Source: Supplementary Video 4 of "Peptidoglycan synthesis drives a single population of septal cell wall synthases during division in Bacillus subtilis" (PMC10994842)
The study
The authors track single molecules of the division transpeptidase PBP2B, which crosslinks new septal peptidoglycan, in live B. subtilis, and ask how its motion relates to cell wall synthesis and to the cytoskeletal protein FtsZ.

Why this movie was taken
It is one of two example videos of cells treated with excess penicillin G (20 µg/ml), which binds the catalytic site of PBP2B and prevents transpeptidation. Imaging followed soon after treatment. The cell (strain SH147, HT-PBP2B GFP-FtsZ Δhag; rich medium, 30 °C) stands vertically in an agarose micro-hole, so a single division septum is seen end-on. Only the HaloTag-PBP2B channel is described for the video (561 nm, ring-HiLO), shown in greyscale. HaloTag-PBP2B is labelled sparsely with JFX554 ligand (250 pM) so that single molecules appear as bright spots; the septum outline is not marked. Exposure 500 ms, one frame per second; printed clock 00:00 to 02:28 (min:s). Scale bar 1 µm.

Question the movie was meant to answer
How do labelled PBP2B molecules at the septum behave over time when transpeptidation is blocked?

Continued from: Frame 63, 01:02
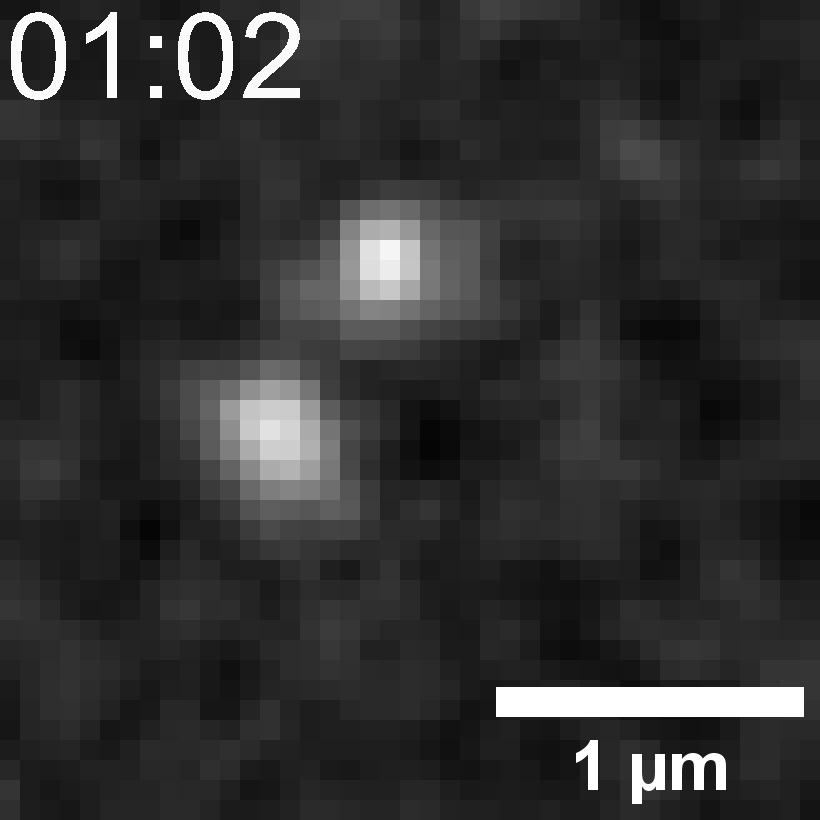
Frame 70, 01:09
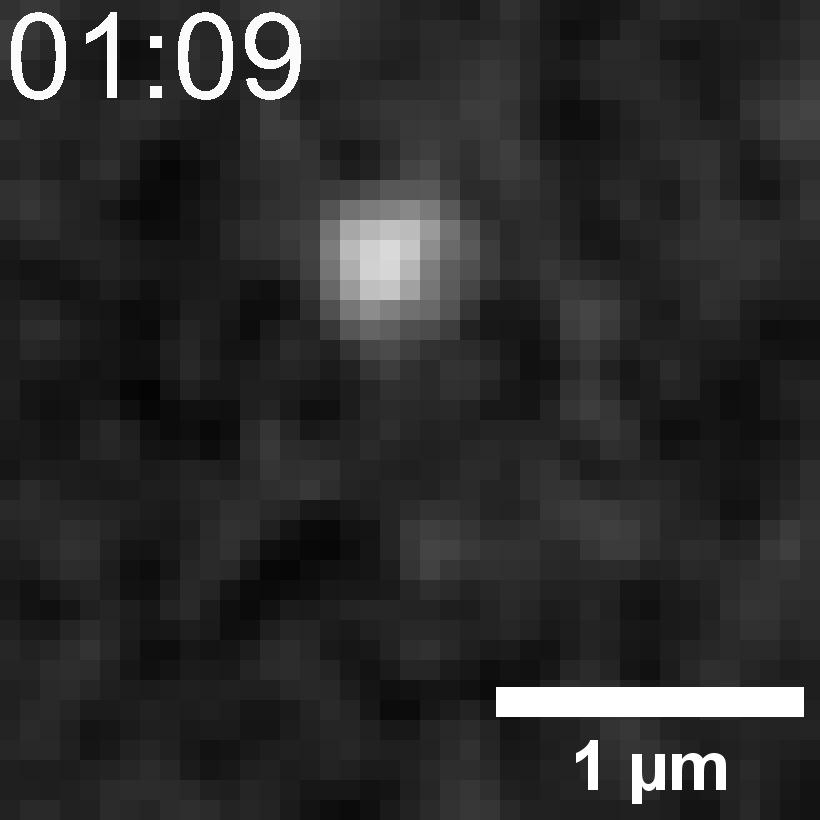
The lower PBP2B molecule's signal ends abruptly, after it had stayed arrested for 68 seconds. It is still compact and within about one camera pixel of its place at 01:08, although dimmer, and by 01:09 only background is left there. The upper molecule stays bright and in place, so a loss of focus or illumination is unlikely. A drop to background in a single step, rather than in several, supports the earlier view that this spot was one labelled PBP2B.

The molecule did not travel away along the septum, and no new compact spot appears nearby. The dye probably bleached, perhaps partway through the 01:08 exposure. PBP2B could instead have let go and diffused fast enough to blur out, or the dye could be in a temporary dark state, in which case signal should return at the same place. Its 68 seconds is therefore a minimum for how long blocked PBP2B can stay held, not a measured unbinding time.

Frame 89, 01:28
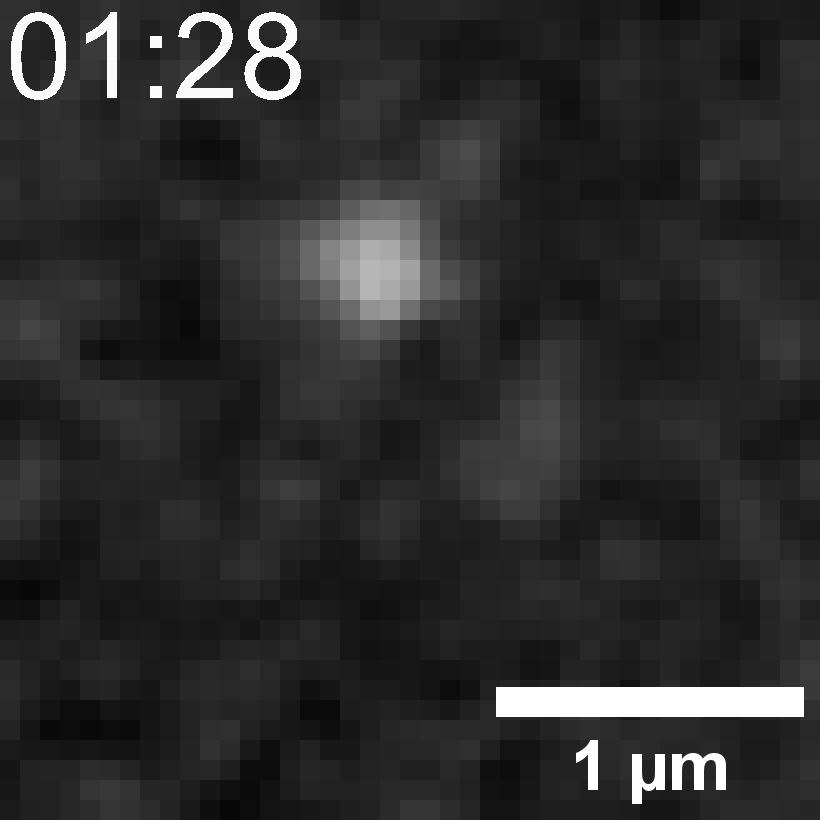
The remaining PBP2B molecule stays arrested for another 19 seconds, now 88 seconds in all. It ends within about one camera pixel of its place at 01:09, with small displacements that do not accumulate. A synthase at 10-20 nm/s would have travelled 0.9-1.8 µm by now, roughly a third to over half of a ring 1 µm across. With its partner gone, their spacing can no longer rule out drift, but drift would have to cancel real motion almost exactly.

No compact signal returns at the lower molecule's former place, so a brief dark state is less likely; bleaching and release remain possible.

The survivor is dimmer at 01:28, but still well above background and within its earlier fluctuations, so it has not let go. The elongated dim patch about 0.8 µm from it could be PBP2B diffusing in the membrane, but is too diffuse to call a binding event.

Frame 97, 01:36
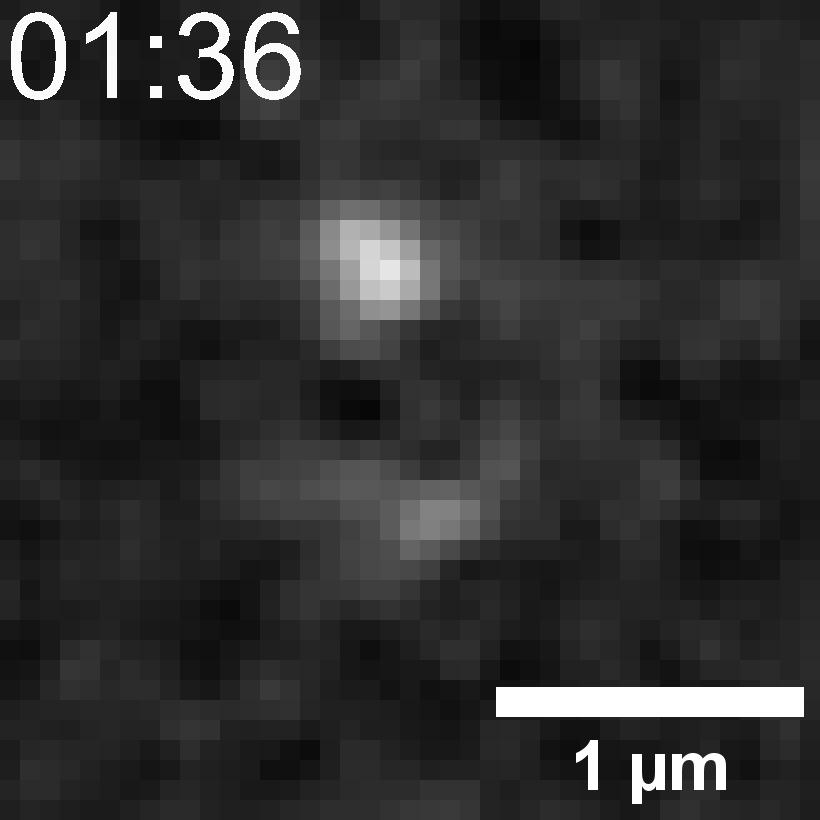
A mobile PBP2B molecule is probably passing through the division site while the surviving molecule stays arrested. Diffuse signal lingers 0.6-0.8 µm from the survivor until 01:31 and is almost lost by 01:33. At 01:36 a brighter core appears about 0.85 µm from the survivor, with dim arms curving to either side. One molecule diffusing in the membrane and pausing briefly within a single exposure could give this core and smear, and the curve could follow the septal edge. More than one molecule is also possible, and a single frame cannot show binding.

The core is unlikely to be the lower molecule returning from a dark state, because it lies about 0.55 µm from where that molecule was held.

The survivor has recovered its brightness, so its dimming at 01:28 was a fluctuation. It remains within about one camera pixel of its place at 96 seconds, when an active synthase would have gone 1.0-1.9 µm. Penicillin-treated cells thus seem to hold both arrested and freely moving PBP2B.

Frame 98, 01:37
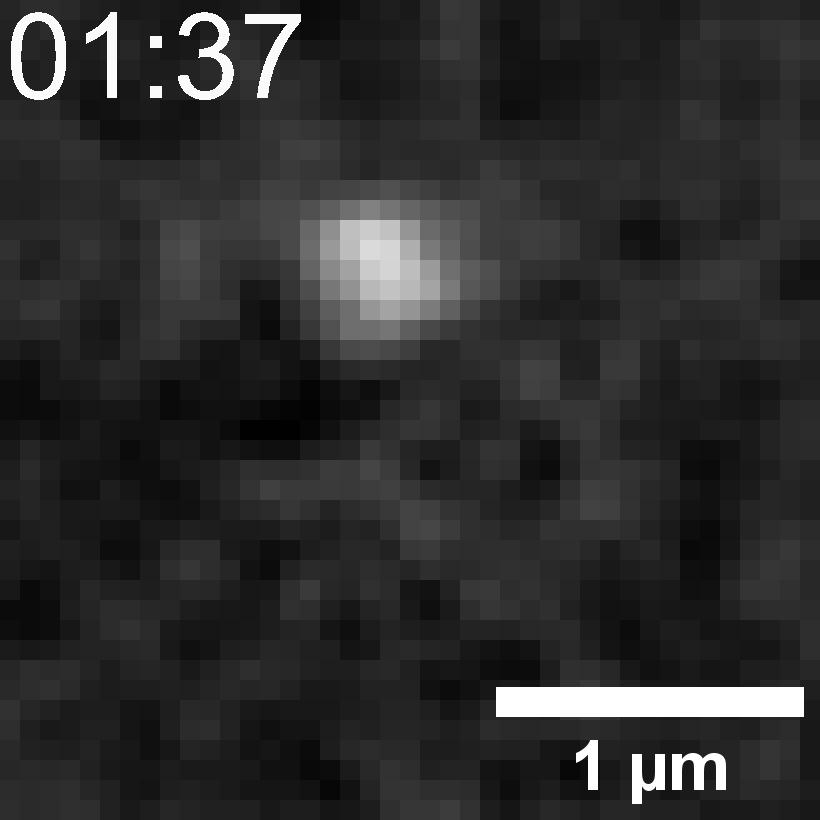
The mobile PBP2B molecule did not bind at the septum. The core that appeared about 0.85 µm from the survivor at 01:36 is gone one second later, and both curving arms have faded, leaving only traces barely above background. This supports the reading of a brief pause rather than capture. At about 0.05 µm²/s, a membrane protein would wander roughly 0.4 µm in a second and blur out over a 500 ms exposure. Bleaching, or movement out of the focal plane, would look the same, so diffusion is the likelier explanation but not a proven one.

The surviving molecule stays arrested, its centre within about one camera pixel of its place at 01:36. It is slightly broader with a lower peak, as in earlier fluctuations that reversed. Because it stays bright while the mobile signal vanishes, a general loss of focus or illumination is unlikely to explain the disappearance.

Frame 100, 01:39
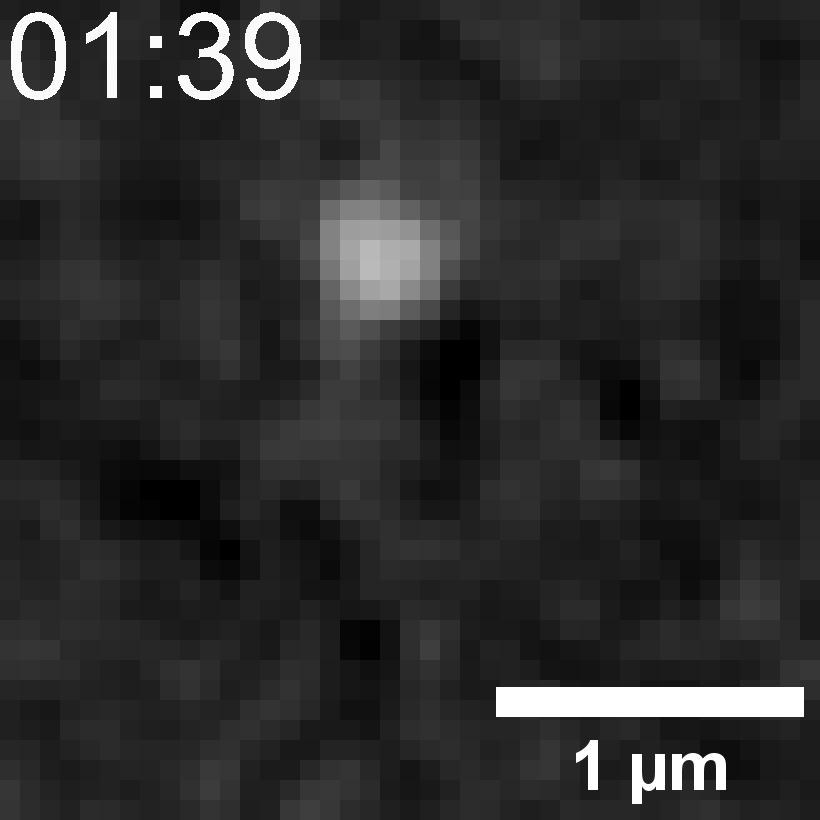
The surviving PBP2B molecule stays arrested, now for 99 seconds. Its centre remains within about one camera pixel of its place at 01:37, while two more seconds would have carried an active synthase only 20-40 nm, so the evidence for a stall is still the long record. The molecule is round again at 01:38, which shows that its broadening at 01:37 was a fluctuation. It then dims at 01:39 but stays compact and well above background, so it has neither let go nor bleached.

The mobile molecule does not return as a compact spot, which fits the earlier view that it was never captured. At 01:39 a very faint, diffuse signal reaches about 0.6 µm from the survivor. PBP2B diffusing in the membrane could smear like this within one exposure, but the signal is hardly above the background flicker, appears in only one frame, and shows no new binding.

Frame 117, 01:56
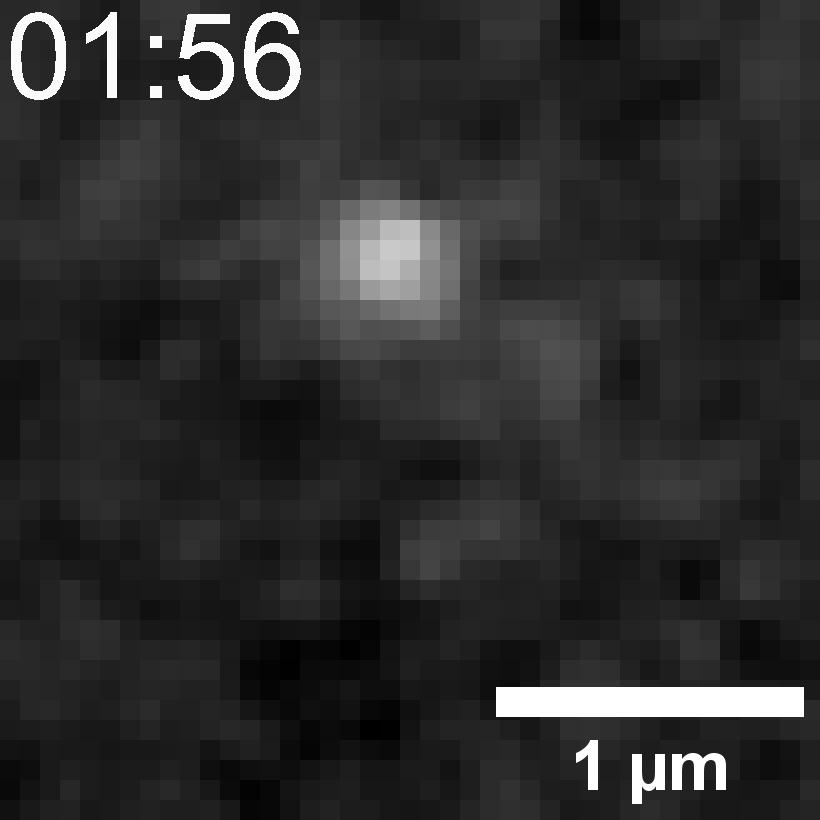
The surviving PBP2B molecule stays arrested for another 17 seconds, 116 seconds in all, which raises the minimum time that PBP2B in this treated cell can stay held. Its centre wavers by no more than about one camera pixel from its place at 01:39. An active synthase would have travelled 1.2-2.3 µm since the start, and cargo of FtsZ treadmilling at 20-35 nm/s 2.3-4.1 µm, up to more than one full lap of a 1 µm ring. The molecule is near its starting place at every stage rather than returning after a lap, so the long hold fits a blocked enzyme anchored to its complex or unfinished wall.

The molecule dims and lengthens around 01:51-01:53 but is rounder and partly brighter again by 01:55-01:56, so this was not release or the start of travel. Two faint patches at 01:56, about 0.6 and 0.95 µm away, could be PBP2B diffusing in the membrane, but they are too diffuse and brief to show binding.

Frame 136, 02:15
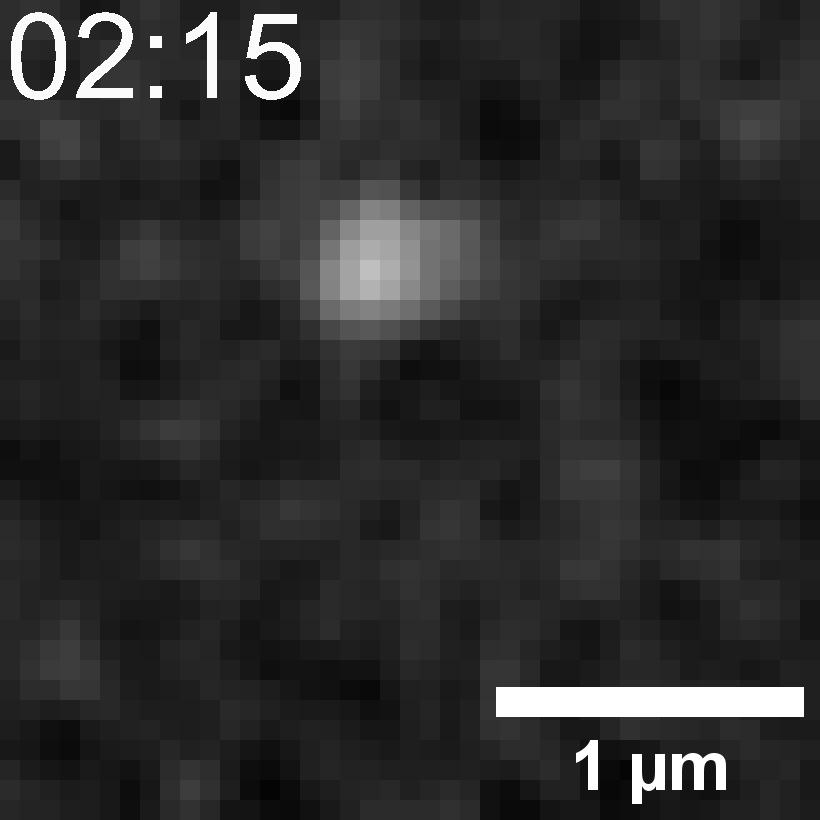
The surviving PBP2B molecule stays arrested for another 19 seconds, 135 seconds in all. Its brightest point wavers by roughly one camera pixel without building in one direction, whereas active synthesis would have added 190-380 nm of travel over this interval. An arrest this long without restart fits the chemistry of penicillin. In other work, acylated PBPs of this class release the drug very slowly, over many minutes to hours, so a blocked molecule would not be expected to regain catalysis within the movie. Its acylation is still inferred, not seen.

At 02:15 the molecule's peak is lower and a dim shoulder lies about 0.25 µm to one side. A diffusing PBP2B passing close by could produce this, as could noise; fainter signal beside it at 02:06 was gone by 02:09. The main spot has not moved toward the shoulder, so a single frame shows neither renewed travel nor a new binding event.

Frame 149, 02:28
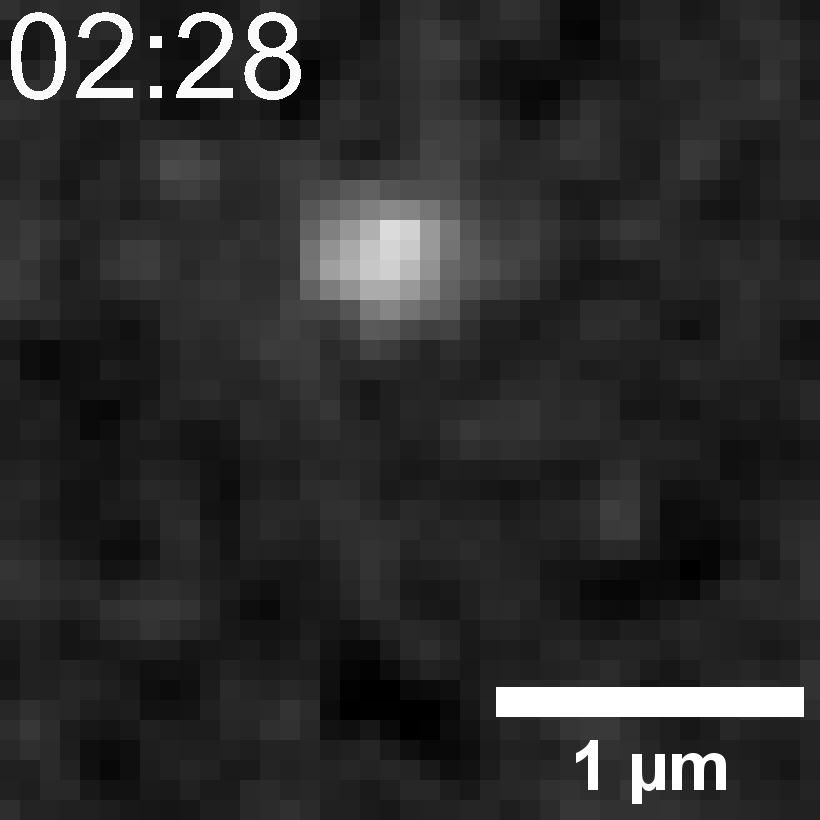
The surviving PBP2B molecule stays arrested to the end of the movie, 148 seconds in all. Its brightest point shifts slightly between 02:15 and 02:28, but its centre stays within about one camera pixel. The shoulder seen at 02:15 is gone by 02:22, and a slanted elongation at 02:26-02:27 gives way to a brighter, still rather broad spot in the same place, so neither was renewed travel or lasting binding of a second molecule. The spot is broader and lower than at the start, but its total signal is about the same, so slight defocus or wobble is likelier than a lost label.

A net displacement of about 0.1 µm or less over the whole record means an average speed below 1 nm/s, against 10-20 nm/s for an active synthase. Blocking transpeptidation therefore appears to stop PBP2B's advance without necessarily freeing it from the division site, as expected if synthesis drives motion. FtsZ treadmilling, which continues for minutes under penicillin G in this species [PMC8079713], did not carry this molecule.

No compact signal returns where the lower molecule was, so it probably bleached or was released. With two molecules, FtsZ unseen and no untreated cell here, causation rests on comparison with controls.

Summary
PBP2B crosslinks the septal wall outside the membrane, in complex with the glycan polymerase FtsW, while FtsZ filaments treadmill beneath. Penicillin G should acylate its active site, leaving the protein in place but unable to crosslink. From 00:00, two HaloTag-PBP2B spots 0.63-0.73 µm apart, each probably one molecule, sat at the presumed septum. The upper one kept within about 0.1 µm of its starting place for 148 s, with an average speed below 1 nm/s. The lower one crept about 0.1 µm toward its neighbour in small steps during the first 20 s, then made no further sustained advance. Their brightness and shape fluctuated, but neither travelled steadily. The lower molecule disappeared between 01:08 and 01:09, by bleaching or release. An untreated cell from the same study shows one molecule circulating at about 12 nm/s, with reversals, which would mean about 1.8 µm of travel in this time. Faint, short-lived patches (00:33-00:44, 01:28-01:31 and 01:36) were probably PBP2B diffusing in the membrane, and none became a lasting bound spot. The likeliest reading is that blocked PBP2B stays held by its synthesis complex or unfinished wall but cannot advance.

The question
In this cell, labelled PBP2B molecules stayed bound and did not move steadily along the septum when transpeptidation was blocked. Frames 00:00, 00:30 and 00:46 show spacing that changed by only about 60 nm, which argues against drift hiding movement. Frames 01:37 and 02:28 show the upper molecule still there after the lower one was lost at 01:09. The movie answers clearly how these two molecules behaved, but only partly why. It supports synthesis-driven motion. In other *B. subtilis* work FtsZ kept treadmilling for minutes under penicillin G [PMC8079713], so running filaments apparently did not carry them. Conversely, in the study's cell treated with the treadmilling inhibitor PC190723, two PBP2B spots still closed by about 0.2 µm in 24 s. However, FtsZ and the septum outline are unseen here and acylation is inferred. A second molecule in the untreated cell also stayed nearly still for over a minute, so the drug's role needs many molecules.

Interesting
1. Long hold. The upper molecule stayed for at least 148 s, whereas FtsZ subunits turn over in about 8 s in other work [PMC11473364]. The anchor may be FtsW's complex or nascent wall rather than FtsZ. The hold is clear; the anchor is a guess. Arresting treadmilling with PC190723, or blocking filament assembly with PC58538, after penicillin, or co-tracking FtsW, would test it.

2. Mobile pool. Patches at 00:33-00:44 and 01:36 stood well above background within the presumed cell outline, and vanished without lasting capture. Their movement fits the 0.04 µm²/s measured for PBP2B outside the septum [PMC7840769]. Blocked PBP2B might diffuse but fail to join complexes, or free sites might be few. That they are molecules is moderately certain; that the drug prevents capture is a guess. Faster imaging with and without penicillin could compare capture rates.

3. Early creep and abrupt loss. The lower molecule's shift of about 0.1 µm in 20 s could be slack, septum tilt or synthesis running down as the drug acts; tracking from the moment of drug arrival would separate these. Its loss at 01:09 beside a steady neighbour fits a single dye bleaching, more likely than release, with moderate confidence. Varying laser power or frame interval would give the true lifetime of blocked PBP2B.

